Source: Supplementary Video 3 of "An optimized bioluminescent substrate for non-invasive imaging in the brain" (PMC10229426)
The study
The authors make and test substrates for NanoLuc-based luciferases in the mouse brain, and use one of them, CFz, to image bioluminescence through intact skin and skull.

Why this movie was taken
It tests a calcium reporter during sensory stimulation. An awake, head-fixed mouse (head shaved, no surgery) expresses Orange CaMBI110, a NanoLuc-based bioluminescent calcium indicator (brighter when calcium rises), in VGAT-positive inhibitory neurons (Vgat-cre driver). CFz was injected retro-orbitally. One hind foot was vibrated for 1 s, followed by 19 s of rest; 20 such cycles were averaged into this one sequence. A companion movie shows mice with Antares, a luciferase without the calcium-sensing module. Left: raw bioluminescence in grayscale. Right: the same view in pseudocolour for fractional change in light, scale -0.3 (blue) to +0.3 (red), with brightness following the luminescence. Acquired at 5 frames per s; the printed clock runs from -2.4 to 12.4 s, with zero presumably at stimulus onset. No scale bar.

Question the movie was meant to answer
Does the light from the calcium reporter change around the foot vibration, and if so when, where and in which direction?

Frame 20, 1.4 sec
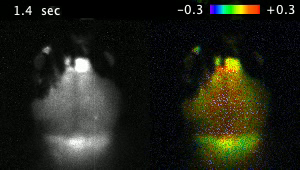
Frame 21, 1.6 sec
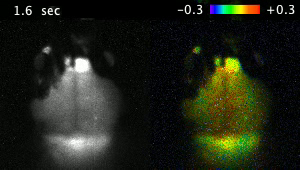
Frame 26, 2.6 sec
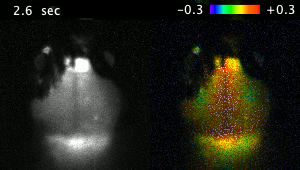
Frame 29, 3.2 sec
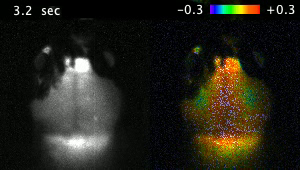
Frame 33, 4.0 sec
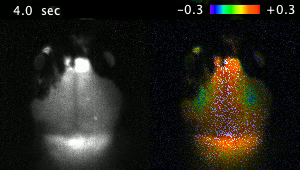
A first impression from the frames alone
Paired lateral patches go below baseline while the rest of the brain brightens, earlier than in the sensor-free mouse. Frames: by 1.8-2.2 s matching lateral patches turn negative, and they stay near or below zero through 4.2 s while medial cortex climbs to about +0.18. Per the notes, the Antares sites are still positive until about 4.4 s. Inference: this early part may be surround-like suppression of inhibitory neurons in lateral (perhaps whisker or face) cortex, or the same blood absorption being stronger in this mouse. The bilateral symmetry fits a global state change or overlying muscle as well as it fits cortex.

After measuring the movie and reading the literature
Twin side-brain patches dim early as brain brightens
After a brief foot vibration, two mirror-image spots on the sides of one mouse's brain glow less than before while the brain around them glows more, earlier than in the one comparison mouse filmed without the calcium sensor; because similar spots appear with two ordinary luciferases, a blood-, oxygen- or tissue-related effect is more likely than silenced inhibitory neurons, but the cause was not tested.

Two things could not be tested: there is no blood, oxygen, muscle or behaviour channel, and images exist for only one mouse per reporter. What follows is firm about the spots and tentative about their cause.

When the hind foot of this awake mouse is vibrated, the inhibitory-neuron calcium reporter brightens over most of the dorsal brain, fades by about 1.8 s, then brightens again. Two mirror-image spots in anterior-lateral cortex miss the second brightening. They reach -0.06 and -0.08 at 2.2 s, return almost to zero at 2.6-2.8 s, and sink to -0.06 and -0.09 by 4.4 s, while midline cortex rises to about +0.26. Both hemispheres show it in raw light and in hue. Of 72 mirrored control pairs, the 3 below -0.02 are all at or beside the spots. Motion, clipping and noise do not account for it.

In the sensor-free Vgat-Antares mouse, homologous spots stay positive until between 4.4 and 4.8 s, and differ from their surround by less than 0.01 at 1.8-2.4 s. The timing difference is real between these two animals. Fitting the Antares deficit to this mouse needs about 1.9-fold gain and a lead of 0.5-0.9 s, depending on the readout.

Silenced inhibitory neurons are the exciting reading. Against it, paired spots appear in 3 of 4 awake example mice, 2 of them with no calcium sensor. One of these uses AkaLuc in excitatory neurons and shows blue spots inside a brightening brain at 5 s. In the present mouse the early and late spots also share a location. I therefore favour a reporter-independent effect of blood, oxygen, substrate or overlying tissue that came earlier and stronger here.

The evidence is mixed. The CaMKIIa-Antares mouse shows no spots. The AkaLuc frame at 2.4 s is dim over much of the brain, so it is weak evidence for an early local onset. The spots already rise less during the stimulus, which suggests a smaller calcium response there. With the spots masked out, the early-late map correlation falls from 0.82 to 0.63. Anaesthesia removes the spots, which fits vascular, neural and movement causes alike.

The passages I read never mention the spots. Fig. 4c pictures them from 3 s with the sensor and 5 s without; Fig. 4d averages over them. Opposite-signed regional haemodynamics in moving mice are known, as are area-specific sham signals from inert fluorophores. What is left as new is modest: the location and two-step time course in one mouse, and a warning that one constitutive animal is a weak timing control. I put a true calcium decrease near 15%.

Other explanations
1. Calcium fall, or a smaller calcium rise plus a fall, in lateral VGAT neurons: about 0.17. For: early phase absent in 1 of 1 Antares movie; smaller rise at the patches already during the stimulus. Against: patches occur in 2 mice with non-calcium reporters; same location as the shared late trough. Untested: several mice per reporter, haemoglobin correction.
2. Overlying muscle, skin flow or movement-linked optics as the cause: about 0.18. For: bilateral symmetry; intact scalp; eye and neck changes in Video 2; no patches under anaesthesia, though this fits any awake-state cause. Against: image shift at most 0.15 px; spots are round with brighter tissue lateral to them. Muscle or scalp flow is not excluded and no atlas or muscle edge is visible to register.
3. Noise, display, clipping, normalisation or light leak: about 0.03. Against: raw and hue agree in 2 of 2 hemispheres; control pairs negative only at the patch.
4. A weaker calcium rise alone: about 0.02. It cannot take light below baseline.

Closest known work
PMC10229426 (source, opened): pictures the patches without describing or quantifying them; it already attributes late signals to haemodynamics. 
PMC6893036 (opened in passages), nearest outside paper: in awake head-fixed mice, locomotion raises blood volume in limb somatosensory cortex while frontal cortex shows no change or a decrease; oxygenation rises globally. Same: opposite-sign regional haemodynamics with movement. Differs: frontal site, locomotion, reflectance. 
PMC12119086 (opened in passages): activity-independent GFP gives event-locked signals of both signs, heterogeneous over dorsal cortex, attributed to haemodynamic occlusion. Same principle; differs in fluorescence and no paired lateral spots in the passages read. 
PMC12791009 (opened in passages): notes a haemodynamic concern for bioluminescent calcium sensors. 
PMC12221400 (search abstract only): bioluminescent oxygen sensing reveals hypoxic pockets in awake cortex. 
PMC9270435 (search listing only): red bioluminescent calcium indicator. 
Left as new: the quantified location, two-step time course and earlier onset of the paired patches in one CaMBI mouse.

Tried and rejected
- Image shift: at most 0.15 px in main.
- Clipping as the cause of the Antares difference: its gray panel clips 27-35% at 3.6 s, yet hue gives the same near-zero early deficit.
- Pure amplitude scaling of the Antares deficit (x1.79 raw, x1.85 hue, zero lag): R2 0.74 and 0.78; not a full account.
- Antares deficit plus this mouse's surround predicts +0.01 at 2.0 s and about +0.11 at 2.8-3.6 s; measured -0.053 and -0.003 to -0.047.
- Light leak at 0.4-0.8 s: gone by 1.2 s.
- High early/late map correlation as proof of one process: weakened, 0.63 with patches masked.
- Searches for lateral negative responses in awake mice gave no title or abstract describing paired lateral spots.

